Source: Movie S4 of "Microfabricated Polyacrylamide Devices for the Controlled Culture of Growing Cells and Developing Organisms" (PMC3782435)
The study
The authors mold polyacrylamide hydrogel into micron-scale structures, clamp it against glass or PDMS, and test whether such devices can hold bacteria, fission yeast and nematodes under the microscope in a controlled aqueous environment.

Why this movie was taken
It belongs to the nematode test. One wild-type (N2) Caenorhabditis elegans embryo, at the three-fold stage when loaded, was placed in a chamber with E. coli OP50 bacteria as food. The square with rounded corners is the chamber, nominally 200 x 200 x 18 µm, molded in gel soaked in M9 and closed by a glass coverslip; the oval object in the first frame is the egg. No fluorescent marker or drug is described; the images are greyscale, 10X objective (NA 0.30), at 22°C. The paper states one image every 15 min per chamber; the spacing of the movie's frames is not stated. The printed clock is in hours, negative before the authors' chosen time zero. The scale bar length is not given.

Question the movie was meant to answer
What happens over time to a single C. elegans animal enclosed with food in a polyacrylamide microchamber, and where in the chamber is it?

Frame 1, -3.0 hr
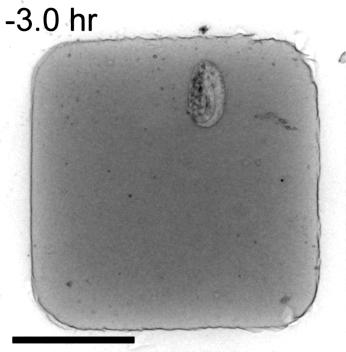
The system is a single C. elegans embryo, still inside its eggshell, sealed into a hydrogel chamber with its future food. By the three-fold stage, as known from other work, contraction of the epidermal actin cortex and working body-wall muscle have stretched the embryo to about three times the egg's length, so it must lie folded, and it twitches and rolls while it secretes its first cuticle. It lives on maternal yolk until it hatches, probably by enzymatic weakening of the shell plus its own movement. The L1 larva then pumps bacteria through its pharynx, and food lets it leave L1 arrest and grow. The experiment asks whether this sequence can proceed under confinement, with water and small solutes exchanged through the gel.

At -3.0 hr the animal has not hatched: the shell outline is unbroken, and it sits off-centre near one wall. If the chamber were exactly its nominal 200 µm, the egg would be only about 46 by 25 µm, against a typical 50 by 35 µm (PMC7196560). The gel has therefore probably swollen beyond its mold, and lengths scaled to the nominal width are likely too small, perhaps by a tenth to a fifth. Curved bands within it fit a folded body, and the dark granular strip is probably intestine, rich in yolk and gut granules. The even grey of the chamber probably comes from suspended OP50, too small to resolve individually here, so food appears plentiful and uneaten. A still frame cannot show whether the embryo is moving.

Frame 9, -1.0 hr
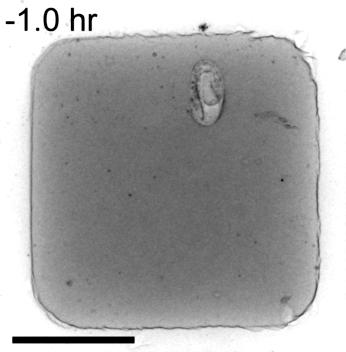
The embryo is alive and repositioning itself inside an intact shell, which settles what one still frame could not. Its granular intestine lies along one side of the egg at -2.8 hr, mostly on the opposite side at -2.5 hr, back at -2.3 hr, opposite again at -2.0 hr, back at -1.8 hr and opposite once more at -1.5 hr. Between -1.3 and -1.0 hr the body shifts its folds, so that the clear, unfilled space moves from one end of the shell to the other. A change of side at nearly every 15-min sample fits body-wall muscle bending and rolling the animal; growth alone would not undo itself. The sampling is too sparse to give a twitch rate.

The body margin is now crisp, with a blunt end or bend beside the clear fluid. A maturing cuticle and a slimmer body probably contribute, though orientation and focus could also explain this, as well as the sparser-looking granules. The shell keeps its size and place, so hatching has not begun visibly, and the bacterial background looks unchanged, as expected for an embryo still living on yolk.

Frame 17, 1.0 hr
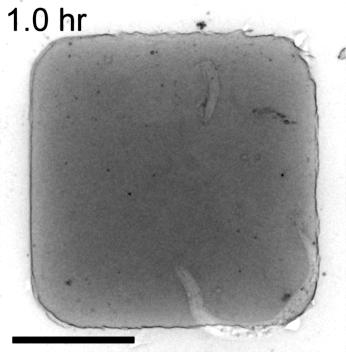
The embryo has hatched and become a free-moving larva, presumably L1. At -0.8 hr it is still coiled inside the shell. By -0.3 hr a clear stretch of body projects out while the granular part remains inside, and by 0.0 hr the whole animal is out. The leading end is probably the head, since the pharynx lacks gut granules. Shell-weakening enzymes and muscle-driven pushing probably opened the shell, though the breach itself is not seen. The emptied shell stays in place, collapsed to a narrow crescent without the body and fluid that filled it.

The unfolded larva crosses to opposite walls within about 15 min and now curves around a corner, slightly overlapping the gel edge. Its sinuous postures fit alternating dorsal and ventral muscle contraction. The bacterial background shows no clearing, so feeding is not demonstrated. Prominent granules at -0.8 hr suggest their earlier sparseness was orientation or focus, not maturation.

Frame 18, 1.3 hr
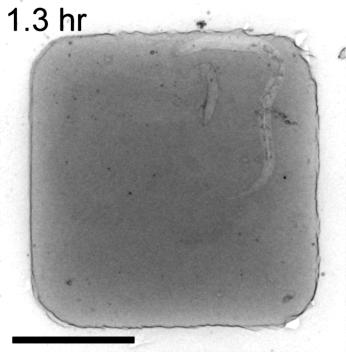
The larva is still swimming or crawling vigorously. Within about 15 min it has left the corner and now lies along the opposite wall, its body bent in alternating directions, as expected from dorsal and ventral muscles contracting out of phase. The path and direction of travel between frames are unknown.

Its anatomy is now easier to read. The clear, blunt end along the wall is probably the head and pharynx, and the other end tapers to the tail. Between them, two granule rows flank a thin pale line, fitting paired intestinal cells around a lumen. A visible lumen suggests a functional gut tube but does not show swallowed bacteria, and the bacterial lawn is not noticeably thinner.

The body measures roughly 180 µm by the nominal chamber width, plausible for a young L1. The wall it had overlapped is smooth again, so the larva probably pushed the gel aside elastically and remains contained. It crosses a fixed debris strand, and the empty shell stays put.

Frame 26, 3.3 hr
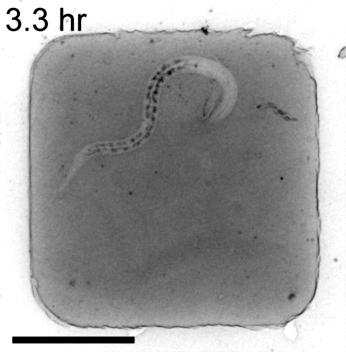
The larva keeps exploring the whole chamber by undulation, with no sign of arrest or paralysis. Its body lies in a new place in every frame, mid-chamber at 1.5 hr, by another wall at 2.0 hr and diagonally across the centre at 2.3 hr. At 3.0 hr its head reaches past a wall, and by 3.3 hr it curls around the empty shell. The wall is again largely restored, supporting elastic yielding of the gel. The shell looks altered from 3.0 hr, perhaps nudged by the larva or out of focus.

The intestine now stands out as two rows of dark granules, behind a clear anterior third that fits the pharynx and ahead of a clear tapering tail. These are probably lysosome-related gut granules. Their darkening could reflect storage from early feeding, but visibility fluctuates with focus and body rotation. The body traces about 210 µm against 180 µm before; some growth is possible, but faint ends make this uncertain. The bacteria show no lasting clearing, so feeding remains unproven.

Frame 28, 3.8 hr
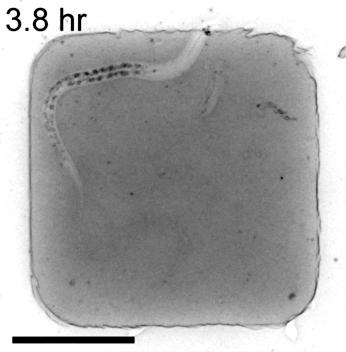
The larva is still roaming, and reverses its heading twice in this interval. By 3.5 hr its head is near the wall opposite the empty shell, with the tail beside the shell; by 3.8 hr the head is back at the wall on the shell's side and the body sweeps around a corner. Turning end for end shows that 18 µm of depth still allows full-body bends, though whether reversals or deep turns produced them is unsampled.

The head meets the wall at nearly full width, without the taper seen at 3.5 hr, so the nose probably presses into or under the gel margin. Faint lengthwise lines in the head may be pharyngeal lumen or cuticle.

Gut granules look larger and denser toward the front in all three frames, suggesting a real regional difference among intestinal cells. Body length is still about 210-215 µm, so no growth is measurable here. The shell remains faint after the larva leaves, so it has probably been flattened or shifted in depth. The bacteria show no clear depletion.

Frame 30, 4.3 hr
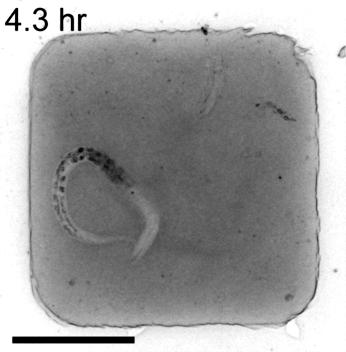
The larva is still roaming freely and now makes a turn of nearly a full loop. By 4.0 hr it has crossed to the far corner and lies along two walls in shallow alternating bends. By 4.3 hr it is back near the opposite side, curved in one direction along most of its length, with its head beside its tail. This resembles an omega turn, in which muscles on one side contract together, though a single frame cannot show whether it completes one.

The anterior intestine is newly dense at 4.3 hr, with granule rows merging and the pale lumen hidden, while the rear rows stay separate. Rolling of the body so that the rows overlap is a likely cause; swallowed bacteria in the lumen are possible but unproven.

Faint darker streaks shift through the suspension, probably bacteria stirred by the larva, without clear depletion. The body remains about 205-210 µm long, so growth is still not measurable. The gel where the nose pressed has recovered.

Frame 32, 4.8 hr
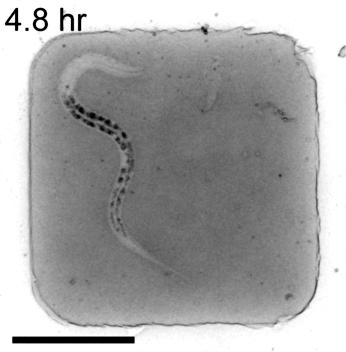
The larva comes out of its loop and crosses the chamber twice. At 4.5 hr its body is bent sharply against the far wall, overhanging the gel edge. By 4.8 hr it lies in an S near the opposite wall with its head hooked, and the gel has recovered.

The anterior intestine again resolves into two granule rows around a pale line, so the merged density at 4.3 hr was probably rolling or focus, not swallowed food. A pale patch just past mid-body, where the granules are displaced to one side, recurs at the same place along the animal in all three frames. It is probably the gonad primordium, four cells that lie ventrally in an L1. If so, the 4.3 hr loop was bent ventrally, as in a typical omega turn.

The body now traces about 235-250 µm, mostly because the fine tail is visible. Earlier values near 210 µm probably missed it, so growth remains unproven. The bacteria show no clear depletion.

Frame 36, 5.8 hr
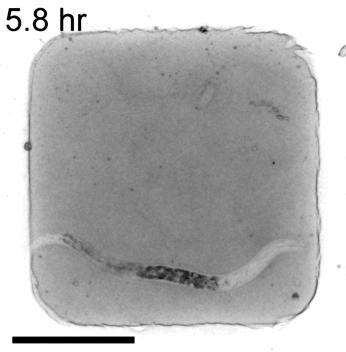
The larva is still active and ranges over most of the chamber in an hour: by 5.0 hr its head runs along one side wall, at 5.3 hr its mid-body arches over another, at 5.5 hr it bends against a third, and by 5.8 hr it spans the chamber from side to side, still about 30-60 µm short of the remaining wall. The route between frames is unsampled. The overlapped walls recover, so the animal stays contained.

The intestine supports the rolling interpretation. Its anterior granule rows merge at 5.0 hr, separate at 5.3 and 5.5 hr, and merge again at 5.8 hr, sometimes while the rear rows stay distinct. The body therefore probably twists along its length, though focus may contribute. The presumed gonad patch is not clear at 5.8 hr, as a rolled body could explain.

The traced length, about 205-235 µm with tail visibility, shows no clear growth within the hour. The bacterial suspension turns paler in a single 15-min step between 5.3 and 5.5 hr and is paler again at 5.8 hr. One small larva is unlikely to clear so much so abruptly, so a change in illumination, focus or mixing is the more probable cause, with feeding at most a contributor.

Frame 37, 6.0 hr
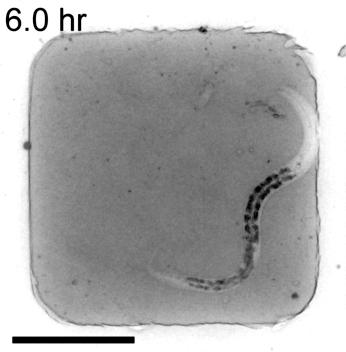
The larva has shifted headward and keeps a propulsive posture. Its tail has left the far wall, and the rear body now lies where the anterior intestine was at 5.8 hr, while the head has reached along the near wall and curled back beside the debris strand. This fits net forward locomotion, though 15 min could hide several reversals. The three alternating bends imply dorsal and ventral muscles contracting out of phase along the body.

The anterior granule rows, merged at 5.8 hr, are again sharply separate around a pale line, as expected if the body rolled back. The pale patch just past mid-body has returned with the granules pushed to one side, which strengthens the gonad-primordium reading. If that side is ventral, the anterior intestine bends ventrally and the head and rear body dorsally.

With the tail visible, the body traces about 230-235 µm, still no clear growth. The bacterial suspension is no paler than at 5.8 hr, so depletion remains unsupported.

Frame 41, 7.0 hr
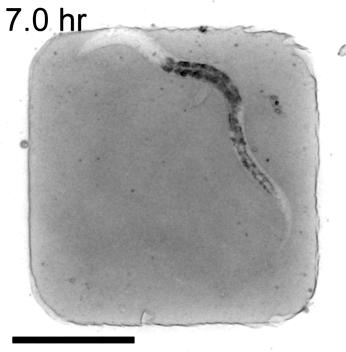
The larva is still actively exploring and turns end for end twice. Its head, beyond the empty shell at 6.3 hr, points the opposite way by 6.5 hr, when the tail overhangs the far gel edge. By 6.8 hr the heading has switched back, and at 7.0 hr the head curves along that same wall, which has recovered. The turns themselves fall between samples.

The presumed gonad primordium lies on the animal's right hand, taken headward, wherever it is clear from 6.0 to 7.0 hr. These reorientations could therefore be in-plane, made by dorsal-ventral bending, although a roll and return could be missed. The patch was on the left at 4.5 and 4.8 hr, so the animal is not fixed on one side and probably rolled over earlier. At 7.0 hr the granule rows blur just ahead of the still-visible patch, so a whole-body roll is unlikely here; local twist or focus fits better.

Body length, about 225-245 µm, depends on the faint tail, but the granular intestine now traces about 130 µm, against about 115 µm at 5.5-5.8 hr, so the larva is probably growing. The bacteria show no obvious depletion. The debris strand is now compacted, probably dragged by the larva.

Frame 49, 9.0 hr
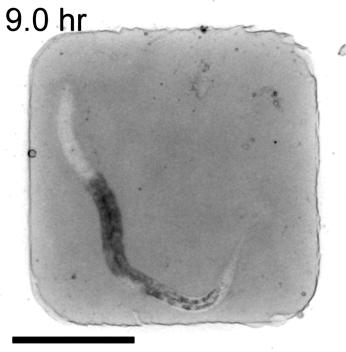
The larva is still active and turns end for end repeatedly, its head pointing to a different side or corner at almost every sample. The presumed gonad primordium was on the animal's right hand, taken headward, at 7.0 hr. It lies on the left from 7.3 to 7.8 hr, on the right from 8.0 to 8.8 hr, and on the left again now, so the larva probably rolls over between samples. On standard agar, worms lie on one side and half-turn flips are reported only in the sleep-like lethargus (PMC4099128); rolling in an active larva suggests that this fluid-filled chamber leaves room to rotate.

From 7.8 to 8.8 hr the anterior intestine forms two crisp rows of dark blocks around a pale lumen, probably gut granules clustered within paired cells. By 9.0 hr those rows merge and blur while the rear rows stay distinct, which fits local twist or focus better than sudden filling.

The larva is growing: its granular intestine, which does not depend on the faint tail, lengthens from about 130 µm at 7.3 hr to 140-148 µm at 8.3-9.0 hr, and the body traces about 260 µm at 8.8 and 9.0 hr. The bacteria show no clear depletion. The empty shell looks more crumpled, probably disturbed by the larva.

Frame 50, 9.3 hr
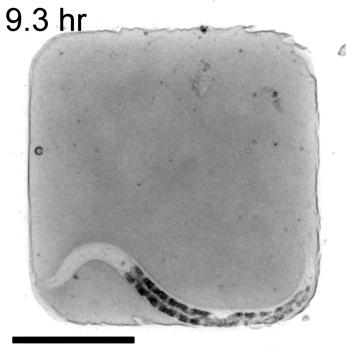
The larva is still moving, and in about 15 min it has swung its head from well up one side wall down to a lower corner, with its rear body following the adjacent wall into the opposite corner. The presumed gonad primordium is sharp again but now lies on the right hand, taken headward, after the left at 9.0 hr, so the larva probably rolled over again. If that side is ventral, the body behind the pharynx curves ventrally and the arched head dorsally.

The anterior intestine, merged at 9.0 hr, is again two rows of dark blocks around a pale lumen, so the merging was a change of view rather than lasting filling. The pale gaps between blocks may be nuclei or cell borders. A small spot just ahead of the intestine may be the pharyngeal grinder, or debris.

The granular intestine traces about 145 µm, within tracing error of 9.0 hr, as expected for 15 min of slow growth. The bacteria show no clear depletion.

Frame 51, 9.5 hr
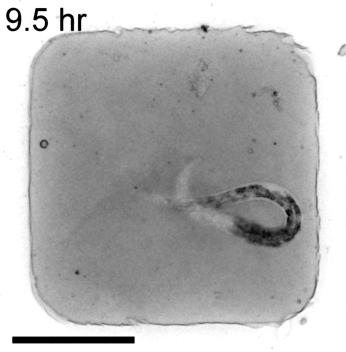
The larva has left the corner and coiled into a closed loop with its head crossing its tail, an extreme one-sided bend. Its clear front region, behind the head tip, leads back to the dense anterior intestine at one end of the loop. The thinner rear intestine returns to the crossing and gives way to a faint tail. Head and tail are blurred, as expected if they overlap at different depths, so the chamber has room for self-crossing.

The presumed gonad primordium now lies on the outer side of the loop, on the animal's left hand taken headward, after the right at 9.3 hr, which suggests another roll. If it marks ventral, this loop is dorsal, unlike the one at 4.3 hr. That is unexpected: in worms crawling on agar, both omega turns and the deeper self-crossing "delta" turns are ventral bends, the delta turn reaching the dorsal side by over-turning (PMC5030097). Either this is an unusual dorsal coil made in confinement, or the body is twisted within the loop and the patch misleads about its direction.

The anterior granule rows merge again, probably from twist or defocus. The body traces about 250 µm, so no growth is evident, and the bacteria show no clear depletion.

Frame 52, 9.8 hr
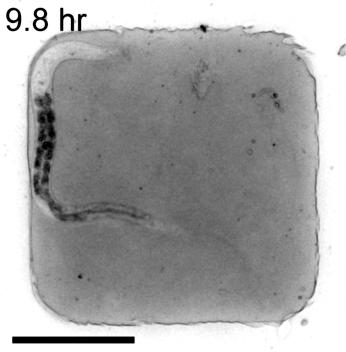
The larva has come out of its self-crossing loop and travelled to the opposite side, so the coil was a transient posture, not entanglement or paralysis. Its head and pharynx now wrap around a corner, the anterior intestine runs along the adjoining wall, and the rear bends away into the chamber. The turn and route fall between samples.

The presumed gonad primordium, a pale bulge at the mid-body bend, stays on the animal's left hand, so no new roll is evident. If it marks ventral, the mid-body and the corner-hugging head both bend dorsally; the wall may help shape the head's curve.

The anterior intestine again shows paired dark blocks around a pale lumen, so its merging at 9.5 hr was a change of view. The foremost cluster, set apart by a gap, may be the first ring of intestinal cells. A small spot just ahead of it recurs from 9.3 hr, modestly supporting the pharyngeal grinder.

Length traces about 250 µm, excluding a faint streak behind that could be tail or stirred bacteria. The suspension shows no depletion.

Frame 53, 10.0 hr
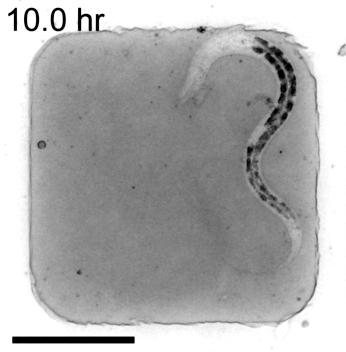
The larva has crossed the chamber within about 15 min and keeps strong undulatory posture. Its head hooks back beside the empty shell, which seems nudged, while the body winds down beside the opposite wall. The presumed gonad primordium remains on the animal's left hand, so no new roll is evident. If it marks ventral, the head and anterior intestine now bend ventrally, the mid-to-rear body dorsally and the tail ventrally. The head's bend has thus switched from dorsal at 9.8 hr, as expected from alternating muscle contraction.

The rear intestine, previously streaky, now resolves into small clusters in two rows, so focus or twist had blurred them. The blocks per row seem to outnumber the nine known rings of intestinal cells, so many are probably granule clusters within cells, not whole cells. The presumed grinder spot is not clear, which weakens that reading.

Body length traces about 260-280 µm, depending on the faint tail. The granular intestine, independent of the tail, stays near 150-155 µm, so growth over this interval is unsupported. The bacteria show no depletion.

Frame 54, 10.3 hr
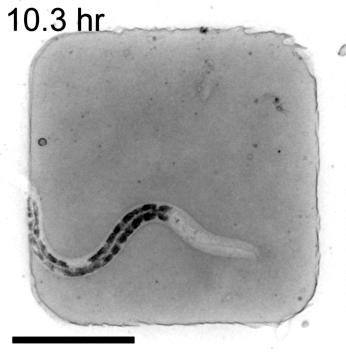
The larva has turned end for end within about 15 min, and its undulatory wave has reversed phase at mid-body. Its head now extends into open suspension, while its rear runs up the opposite wall and the faint tail overhangs the gel. The presumed gonad primordium stays on the animal's left hand, so no new roll is evident. If it marks ventral, the mid-body now bends ventrally and the anterior intestine dorsally, the opposite of 10.0 hr, while the head still bends gently ventrally. That fits alternating muscle contraction; the turn itself is unsampled.

The small spot just ahead of the intestine is clear again, restoring support for the pharyngeal grinder, and a faint lengthwise line ahead of it may be pharyngeal lumen. The foremost gut clusters remain set apart by a gap, as expected for the first intestinal ring.

The granular intestine traces about 145-150 µm, so no growth is measurable, and the bacteria show no clear depletion.

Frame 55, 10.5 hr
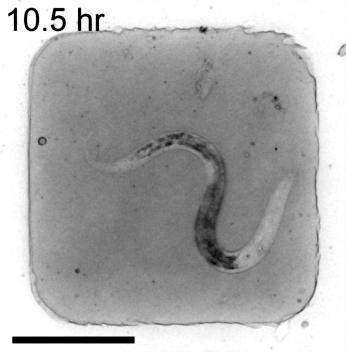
The larva has left the wall for open suspension and rolled over within about 15 min. Its presumed gonad primordium, a pale notch with the intestine displaced around it, is now on the animal's right hand, taken headward, instead of the left at 10.3 hr. If that side is ventral, the mid-body still bends ventrally, while a deep dorsal bend has spread from the anterior intestine into the pharyngeal region, replacing the head's gentle ventral bend. This fits continued alternating muscle contraction, though the path is unsampled.

The crisp anterior granule blocks have merged into a diffuse band, while the rear clusters stay separate. Twist or a change in focal height probably explains this better than sudden gut filling. Two small spots now lie ahead of the intestine, so the pharyngeal grinder reading is less secure.

With its fine tail visible, the animal traces about 265-275 µm, but the intestine remains near 145-150 µm, giving no support for growth. The bacteria show no clear depletion.

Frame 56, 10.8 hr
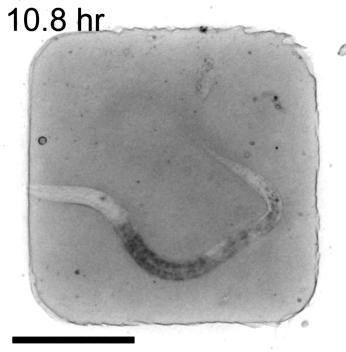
The larva has turned end for end and crossed the chamber within about 15 min, so its head now meets the opposite wall while the faint tail trails into mid-chamber. The presumed gonad primordium remains on the animal's right hand, so no new roll is evident. If that side is ventral, the anterior intestine has switched from a dorsal to a ventral bend, the rear has a sharp ventral bend, and the region around the pharynx bends dorsally. This again fits body-wall muscles alternating as waves pass along the body; the turn itself is unsampled.

The intestine is less dark than it has been for hours. Its anterior granules are still a diffuse band with only hints of two rows, and even their darkest parts are paler than when the rows merged at 9.0 hr. The rear clusters blur too. Focus or twist probably explains the blur, but the overall paling could mean that the intestinal cells are starting to lose granule contents. One dark spot remains clear in the pharyngeal region.

The intestine traces about 150-160 µm, within tracing error, so growth is unproven. Faint uneven shading probably reflects stirred bacteria; sustained depletion is not evident.

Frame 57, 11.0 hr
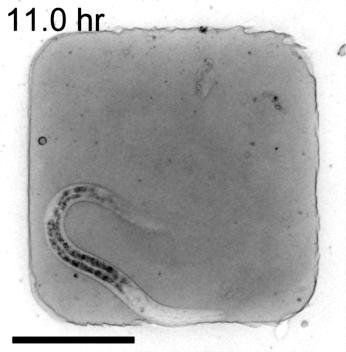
The larva's gut granules have shrunk and thinned. The anterior intestine is in focus again as two rows around a pale lumen, but the large dark blocks of 10.0-10.3 hr are now small separate granules, and the dark area is about 40% less than at 10.3 hr. Defocus cannot explain sharp but smaller granules, so the intestinal cells are probably using up or discharging stored material.

The larva has turned end for end again but kept to the same side of the chamber. Its head now runs along a neighbouring wall, and its rear lies near where the head end was at 10.8 hr. It may have curved along the wall and continued forward, though the route is unsampled. The presumed gonad primordium, a pale gap in the outer granule row at the main bend, remains on the animal's right hand. If this is ventral, mid-body and head bend dorsally, with shallower ventral bends between and behind.

A dark spot lies nearly 20 µm ahead of the granules, off-centre toward the presumed ventral side. It matches the farther of the two spots at 10.5 hr rather than the central one just ahead of the gut, so it does not test the grinder reading; part of the excretory system is possible. The visible body traces about 240-250 µm plus faint tail. Growth is not measurable, and the bacteria show no depletion.

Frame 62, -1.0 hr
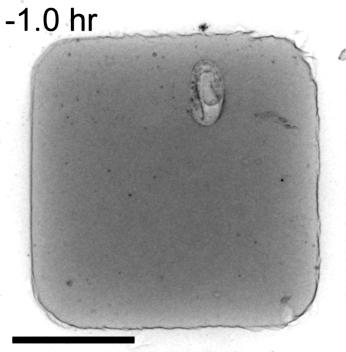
The larva stops roaming at 11.3-12.0 hr. Mid-body and tail keep one posture, with no measurable shift between samples, while the head still changes position until 11.8 hr and is almost still by 12.0 hr. Reduced movement with residual head motion suggests L1 lethargus, the sleep-like state before the molt. The time is slightly early but plausible at 22°C: larvae fed OP50 in chambers at 25°C take about 13 hr for the whole L1 stage, lethargus included (PMC9170734), and at 20°C the L1 molt begins about 15 hr after hatching (PMC9047341). Illness or early death remains possible; neither pumping nor a shed cuticle is seen.

The gut granules continue to fade along the whole intestine while the body outline and nearby debris stay sharp, so defocus is unlikely. Their dark area halves from 11.0 to 11.3 hr and is almost gone by 12.0 hr. The intestinal cells may be consuming stores or losing granule contents.

The last frame, at -1.0 hr, is an exact repeat of the earlier embryo image added at the end, so the larva has not turned back into an egg. The suspension in that frame looks denser than at 11-12 hr, which leaves slow depletion possible, but brightness also shifts abruptly between neighbouring samples, so this difference alone does not show feeding.

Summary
A three-fold embryo, living on maternal yolk, used its working muscle to roll inside its eggshell (-3.0 to -1.0 hr). It was partly out by -0.3 hr and free by 0.0 hr, leaving a collapsed shell. Until about 11.0 hr the larva, presumably L1, roamed by alternating dorsal and ventral bending, turned end for end, rolled over and pressed into elastic gel walls.

The larva grew. Its granular intestine traces about 105 µm at 3.5 hr, 130 µm at 7.0 hr and 150 µm at 10.0 hr, with no clear gain by 10.5 hr. These lengths assume a 200 µm chamber; the egg looks small on that scale, so true lengths are probably somewhat larger. The bacterial suspension is paler after 5.5 hr, but mostly through one step between 5.3 and 5.8 hr, with little further change from 7.0 to 12.0 hr, so illumination, focus or mixing could explain it. Gut granules shrank and paled from about 10.8-11.0 hr, and from 11.3 to 12.0 hr the animal nearly stopped moving, possibly entering lethargus before the L1 molt. The final -1.0 hr frame is a repeat of the earlier embryo image, not biology.

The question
The movie answers this partly. It clearly shows one embryo hatching (between -0.5 and 0.0 hr) and the larva staying enclosed to 12.0 hr. The egg lay off-centre near one wall. The larva then used the whole chamber, touching all four walls between 4.0 and 5.5 hr and usually changing place every 15 min, before settling along one side wall with its head by the adjacent wall at 11.3-12.0 hr. It overlapped gel edges but never escaped. Growth is measured (3.5, 7.0 and 10.0 hr) and implies feeding, but ingestion was never seen and depletion of food is not established. Routes between samples are unknown. No molt or later stage is shown, and one animal without a control cannot show that development is normal.

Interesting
1. Quiescence at 11.3-12.0 hr, with residual head movement at first, could be L1 lethargus. I am moderately sure: growth normally halts in lethargus, and L1 takes about 13 hr at 25°C in similar chambers (PMC9170734), so the timing is slightly early; illness or death remains possible. Imaging every few seconds should show stopped pumping, arousability and then a shed cuticle; a molting-gene reporter such as mlt-10 would help.

2. Gut granules are small at 3.8 hr, form large dark blocks by 7.0 and 10.0 hr, shrink to separate granules by 11.0 hr, before the animal stops, and are almost gone by 12.0 hr. The intestine may store material during feeding and use or release it near the molt. I am fairly sure of the change, unsure of the cause. Lysosome-related organelle and lipid markers, with fed and unfed larvae, would test it.

3. The presumed gonad primordium switches hands between samples, so the larva probably rolls while active, whereas on agar flips are reported only in lethargus (PMC4099128). By this mark its loop was ventral at 4.3 hr but dorsal at 9.5 hr, which is odd because omega and delta turns both bend ventrally on agar (PMC5030097). I am moderately sure of rolling, less of loop direction. Fast imaging with gonad and ventral-cord markers, at several depths, would test both.

